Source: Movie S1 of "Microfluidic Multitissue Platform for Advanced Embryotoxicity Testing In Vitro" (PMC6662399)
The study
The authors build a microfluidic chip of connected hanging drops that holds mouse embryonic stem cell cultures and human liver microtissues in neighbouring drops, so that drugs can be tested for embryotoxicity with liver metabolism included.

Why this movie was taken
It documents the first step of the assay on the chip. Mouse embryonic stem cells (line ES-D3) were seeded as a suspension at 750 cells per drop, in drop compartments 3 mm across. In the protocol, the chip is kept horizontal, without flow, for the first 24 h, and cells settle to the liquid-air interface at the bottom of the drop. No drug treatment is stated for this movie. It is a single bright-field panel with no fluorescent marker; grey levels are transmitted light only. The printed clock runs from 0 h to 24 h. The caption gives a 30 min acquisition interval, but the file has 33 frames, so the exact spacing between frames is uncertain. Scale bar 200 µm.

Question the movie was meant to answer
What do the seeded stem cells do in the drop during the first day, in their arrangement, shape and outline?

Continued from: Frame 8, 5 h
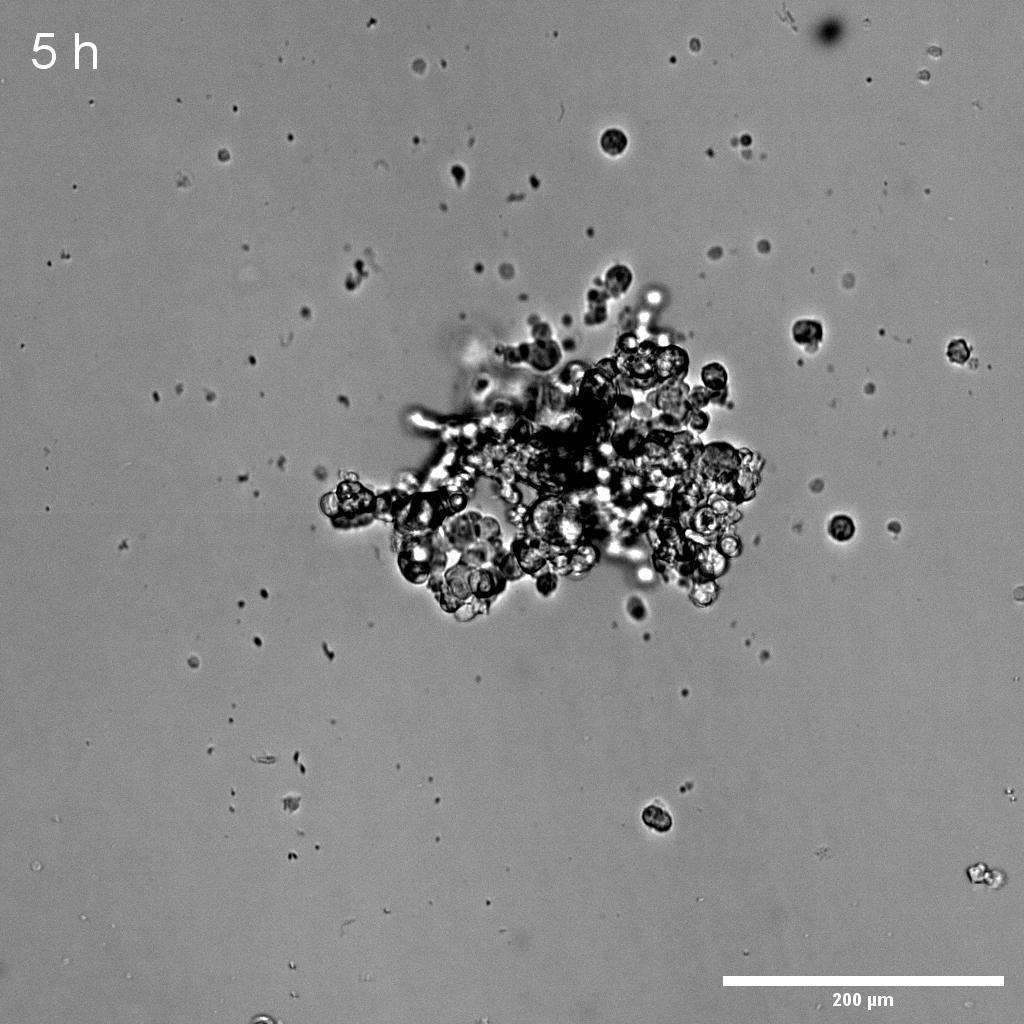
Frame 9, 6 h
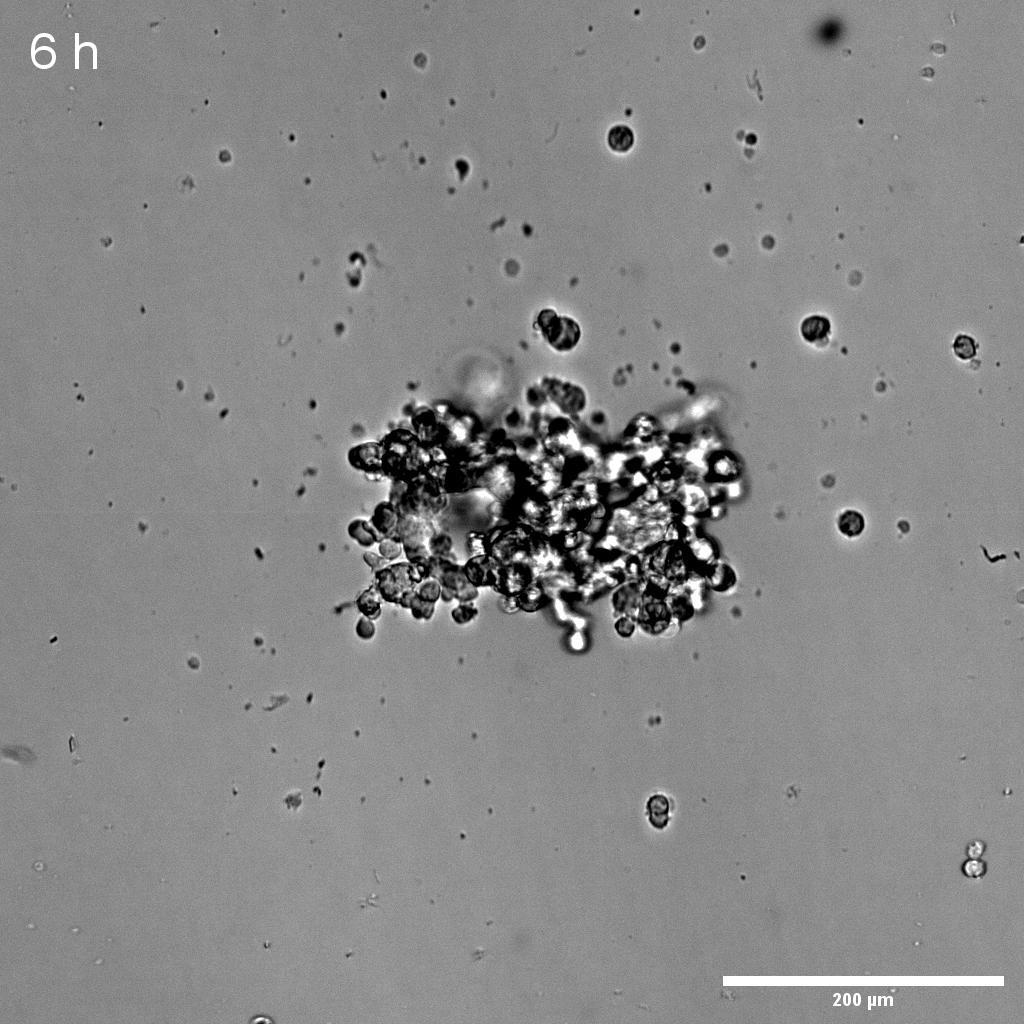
The stem cell mass is pulling in its projections and becoming a blockier, shorter-armed aggregate: its width falls from roughly 315 to 285 µm and its main body from about 225 to 190 µm in height. The upper lobe has sunk into the body and the long side arm has apparently folded up against it. Isolated single cells shift only several micrometres, some outward, which again favours pulling through contacts, though folding under weight may contribute.

Compaction remains uneven. Lobe margins still carry round, bulging cells, and the lower lobe on the side with the opening looks looser than before, so its smoother appearance may have depended on orientation. The opening persists, partly overlaid by defocused material. The core's dark zone has broken up, so darkness alone was weaker evidence for stacking than I suggested; defocused limbs still indicate depth.

A small cluster just outside has probably moved about 50 µm closer but remains unattached, while another now appears to touch the edge, so recruitment continues.

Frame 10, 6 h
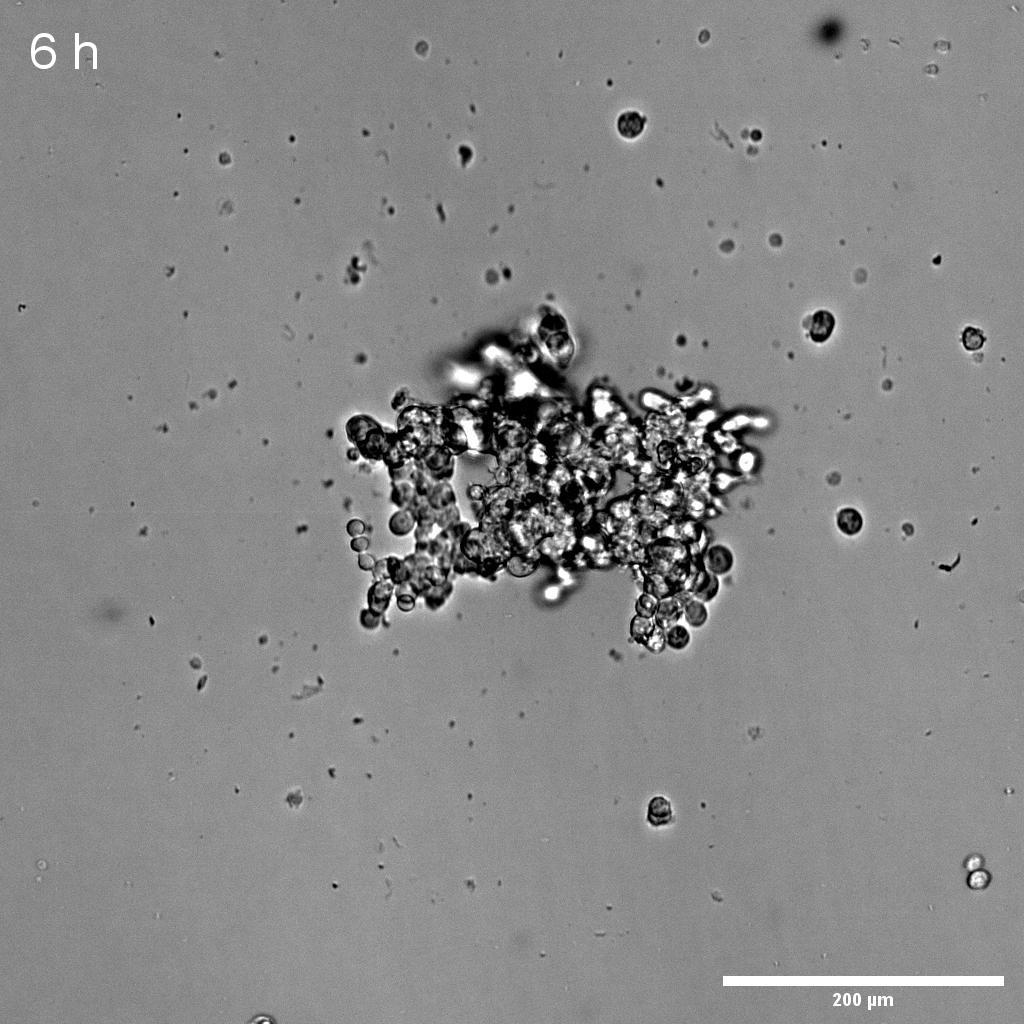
The stem cell aggregate has partly unfolded, widening from roughly 280 to 305 µm and again showing distinct arms around a lumpy core. The side column now stands out as a strip two to three cells wide beside a clearer opening. A chain of three round cells hangs off it, and a leg of round cells extends from the opposite lower corner. Its links are therefore still flexible, and the blockier shape I described last time was probably partly overlap and orientation. Nearby isolated cells moved little, so the mesh itself probably tilted or relaxed, though I cannot tell whether cell forces or fluid motion drove it.

The small cluster just outside now appears tethered to the upper edge by a thick, defocused limb, possibly by docking, although overlap at different heights could look the same. Compaction remains patchy: the upper corner and core hold smooth-edged clumps, while the column and leg keep visibly separate cells. A narrow gap within the core shows that it is not yet solid.

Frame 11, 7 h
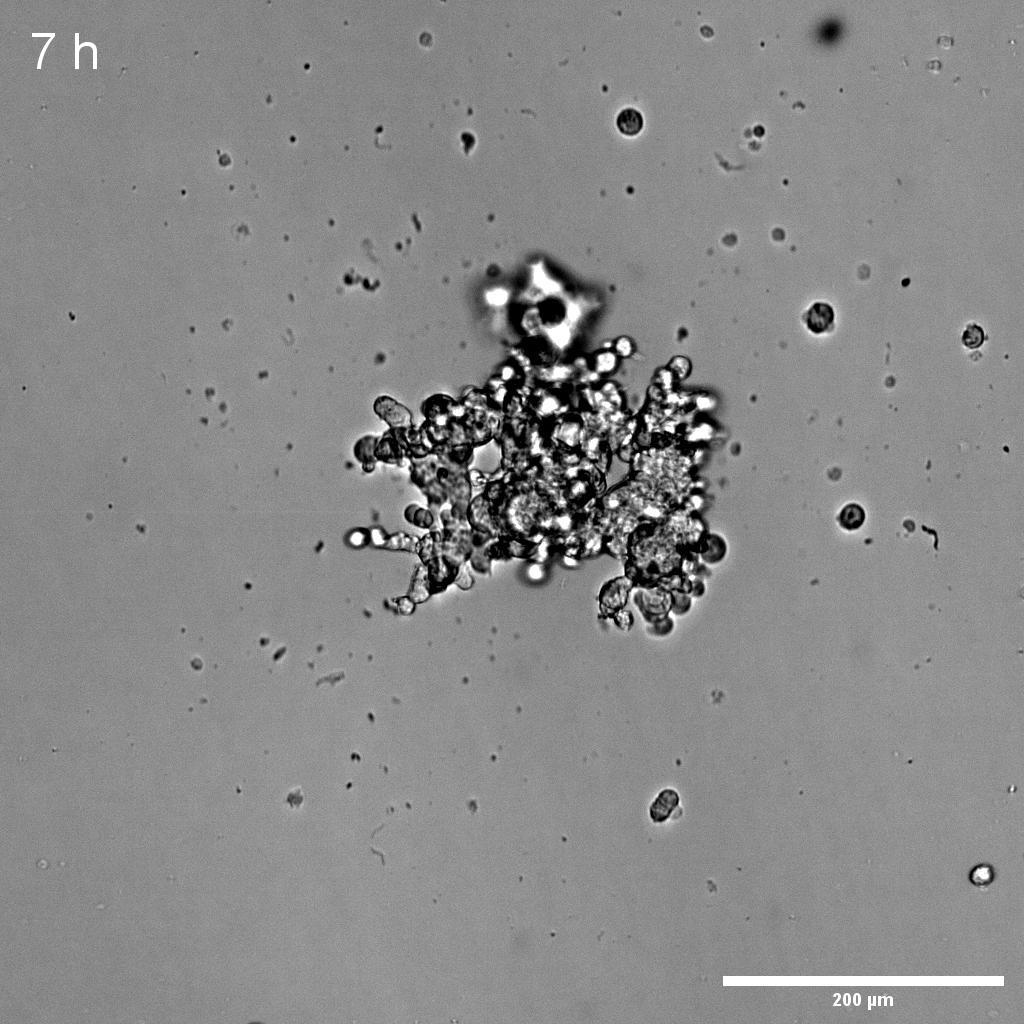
The stem cell aggregate is contracting again, and its cells are merging more visibly into shared tissue: its width falls from roughly 305 to 270 µm while nearby isolated cells barely move, which favours tension carried through cell contacts. The opening beside the side column has shrunk from about 50 to 20 µm long, and the column's cells have lost much of their separate outlines, probably as contacts broaden. The opposite lobe also looks more continuous, with finely textured, smooth-edged clumps where the leg of round cells has partly drawn in. Rounding remains incomplete, because short arms still project and the chain of three cells has swung outward with a smoother base.

The defocused upper limb now extends farther out and looks angular, so it is probably the non-cellular fragment; the small cluster beside it is no longer distinct, and its docking remains unresolved. Below the aggregate, the isolated doublet still shows its two cells, as it has since the start. It turned end-on at the previous time and lies lengthwise again, so the apparent change is rotation and gives no sign of division.

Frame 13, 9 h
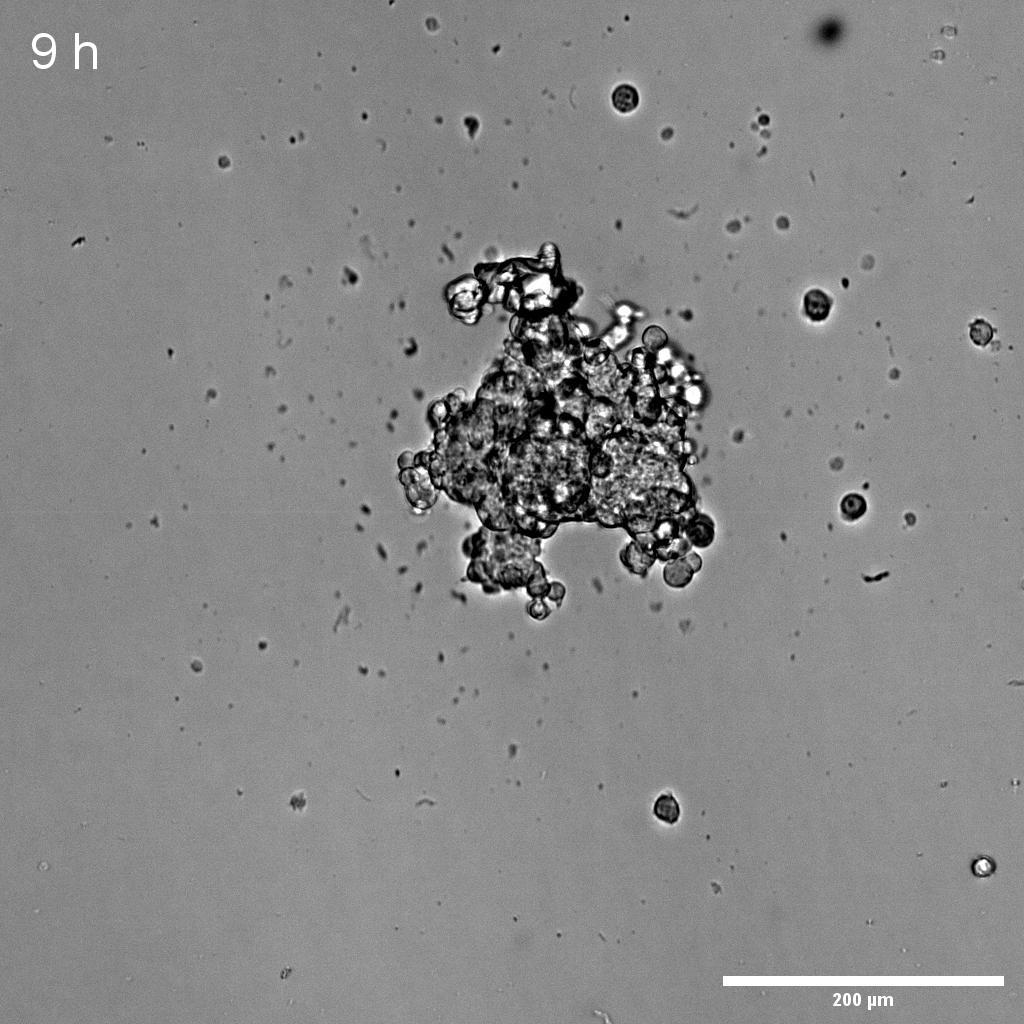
The stem cell aggregate is moving from a folding mesh to a compacting tissue: arms retract, holes close, and small clumps fuse into larger lobes. Its cellular width falls from roughly 270 to 225 µm, and both openings have closed or been covered. The side column has folded against the core, leaving its lower part as a stubby lobe.

The core now shows two adjoining domains about 65-70 µm across, with smooth margins and few distinct cell outlines. Contacts have probably broadened within each, while the cleft between them marks incomplete fusion; sharper focus also changes their look. Round cells persist at the corners, where they have fewer neighbours. Isolated cells did not move inward, again favouring pulling through contacts.

The angular body at the upper edge comes into focus as the refractile, non-cellular fragment, still attached. The isolated doublet is also losing its waist: its outline goes from about 27 by 16 to 21 by 18 µm. Two cells with no other neighbours may therefore be compacting over the same hours as the aggregate, although an end-on view could look the same for now.

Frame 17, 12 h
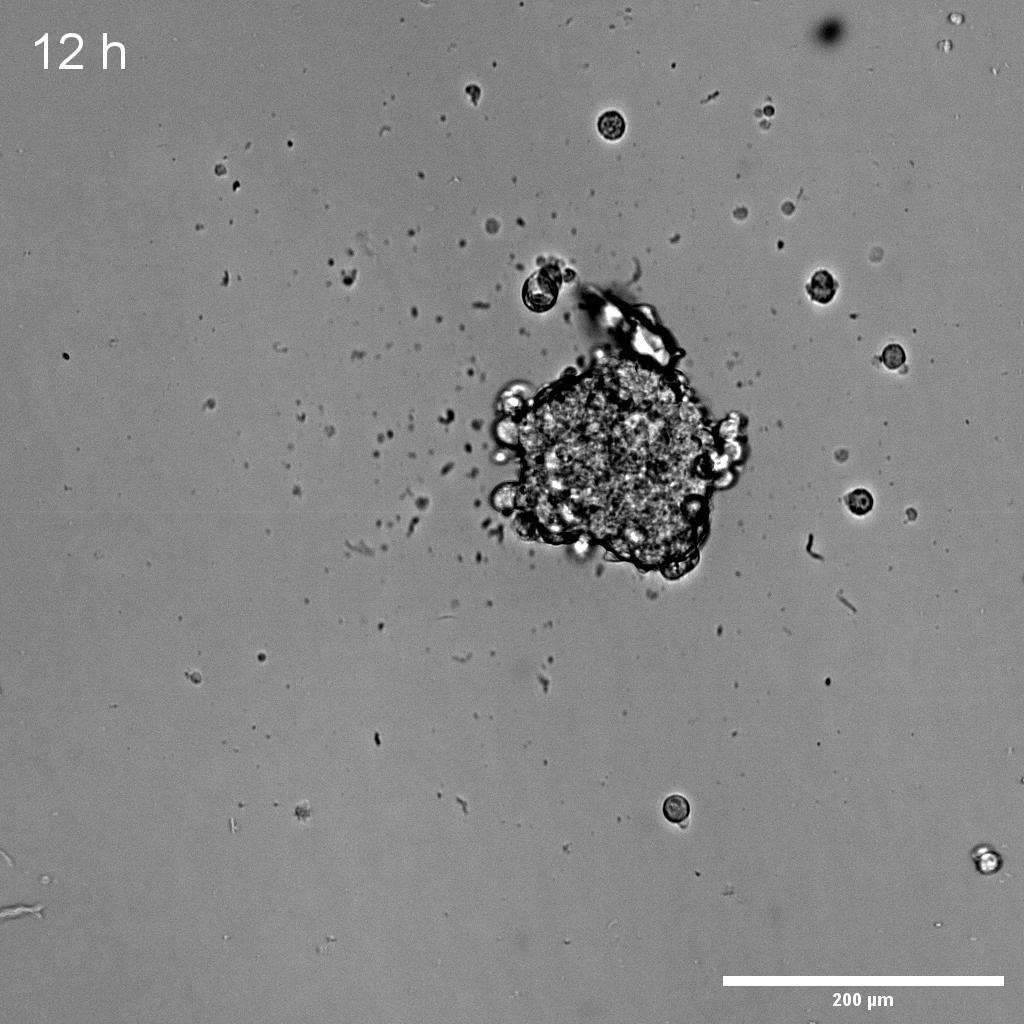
The stem cells have fused into one compact embryoid body-like tissue. The two core domains merge first, their cleft fading by about 10 h; then the lower lobe and upper cap are drawn in. The main body is now about 140 by 160 µm, with few distinct internal cell outlines and a nearly continuous dark rim, consistent with a thick, steep-sided mass. Contact spreading within clumps has probably given way to tissue-scale fusion: in other cell aggregates, tension and neighbour exchange merge lobes like viscous droplets. The angular outline shows that rounding is unfinished.

Contraction is lopsided, one flank advancing while the other barely shifts. Most isolated cells moved little; one drifted about 65 µm inward but did not join, so loss of projections, more than recruitment, reshapes the mass. The isolated doublet has meanwhile become a single smooth sphere about 20 µm across, nearly round in every view since 9 h while its small attached bud changes position. Rotation explains that poorly; two cells compacting into one body fits better.

Round cells remain on both flanks; they may be weakly adhesive, dividing or dying. The fragment stays attached, but a small clump at its tip now looks separate.

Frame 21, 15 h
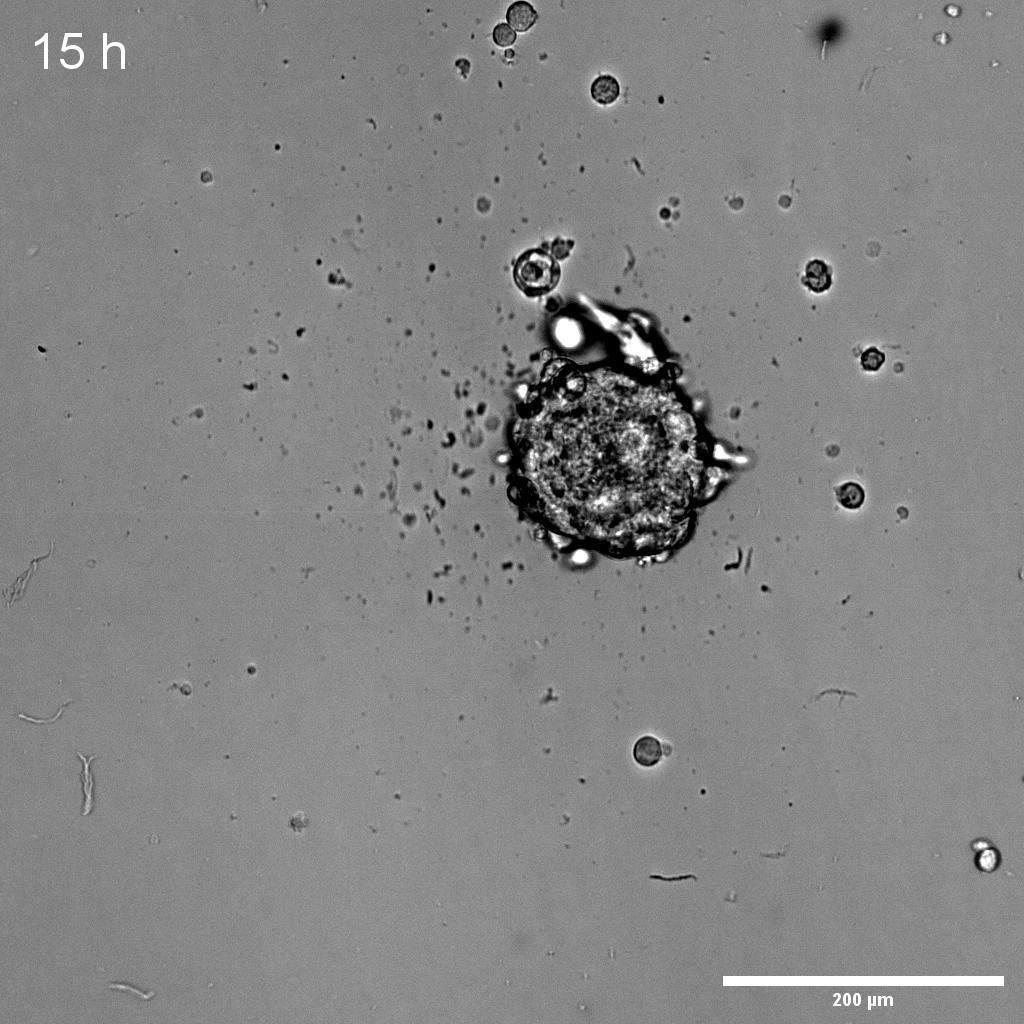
The embryoid body is rounding up, behaving now like one cohesive tissue rather than a set of joined lobes. Its long axis shortens from roughly 160 to 140 µm while its width barely changes. The lower corner is drawn in and the straight flanks bow outward, leaving a nearly circular outline. Most of this is done by about 13 h, and size then nearly plateaus. Such quick relaxation fits tissue surface tension, in which cells maximise mutual contact and cortical actomyosin tightens the free surface. Cell division may add volume, but cannot be measured here.

The bulging cells on both flanks have mostly flattened or been taken in, which favours late integration over permanently weak adhesion for many of them; a few round cells and a short spike remain. One isolated cell has drifted about 40 µm inward, while another moved outward, so recruitment still contributes little. A nearby isolated cell has turned ragged, probably dying. The separate clump now looks swollen and ring-like, and a refractile sphere sits beside the attached fragment; neither is identifiable.

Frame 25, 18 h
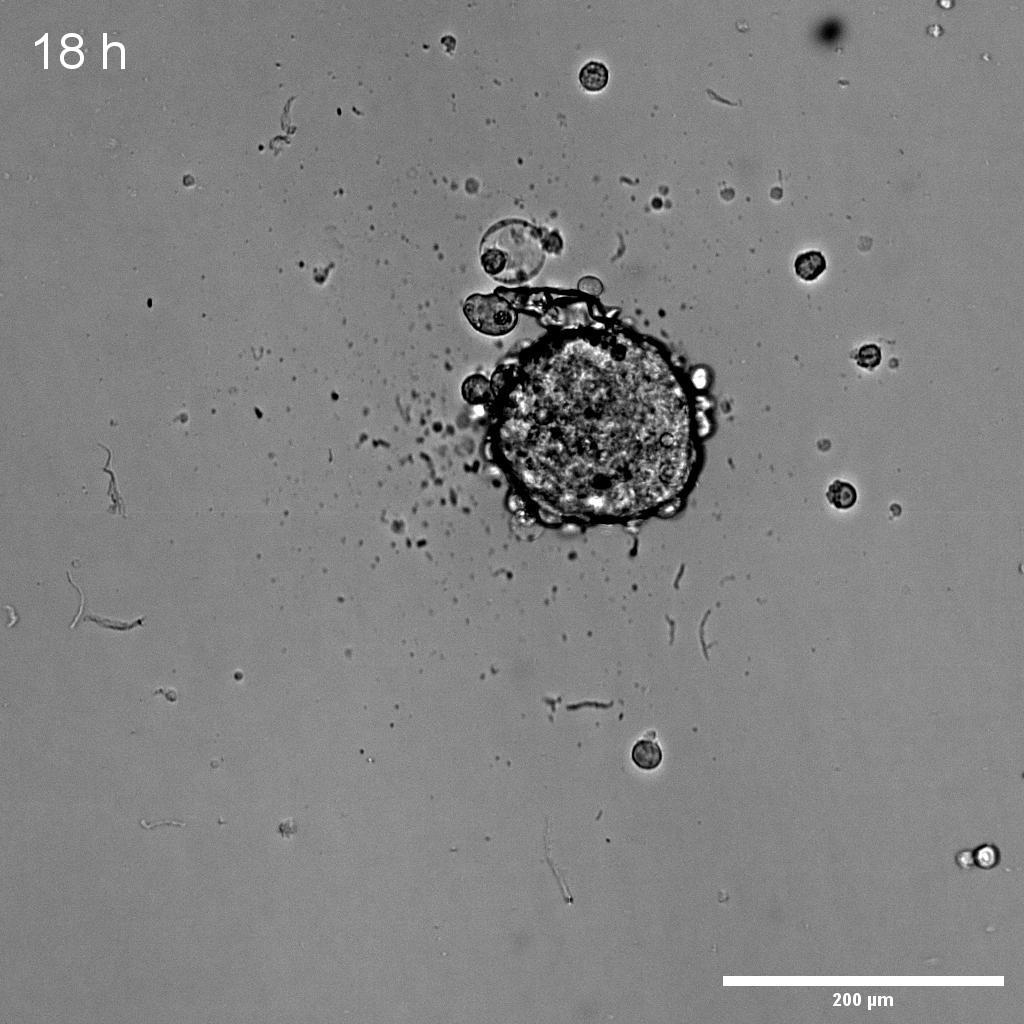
The embryoid body has essentially finished rounding and now behaves as a single unit. Its diameter stays near 140-150 µm, but the mean edges up by about 4-5% since 15 h, close to the limit of measurement. That could be early growth by cell division or a slight flattening. It shifts roughly 25 µm, while its spike and fragment move around the rim in the same sense and its surface texture turns with them, by about 25° in the largest step, so the whole mass rotates. The spike also shortens into small round bodies against the surface, consistent with surface tension absorbing projections, while the fragment folds down onto the body.

A distant doublet travels about 250 µm and apparently docks on one flank by about 17 h, so recruitment continues after rounding. Its speed points to settling or fluid motion rather than crawling; other isolated cells barely move.

The separate ring-like clump balloons to nearly 50 µm, with a thin wall, clear contents and a compact cell-like body, probably degenerating cells taking up fluid. The refractile sphere now looks similarly cellular, holding vacuole-like inclusions. Neither appears incorporated.

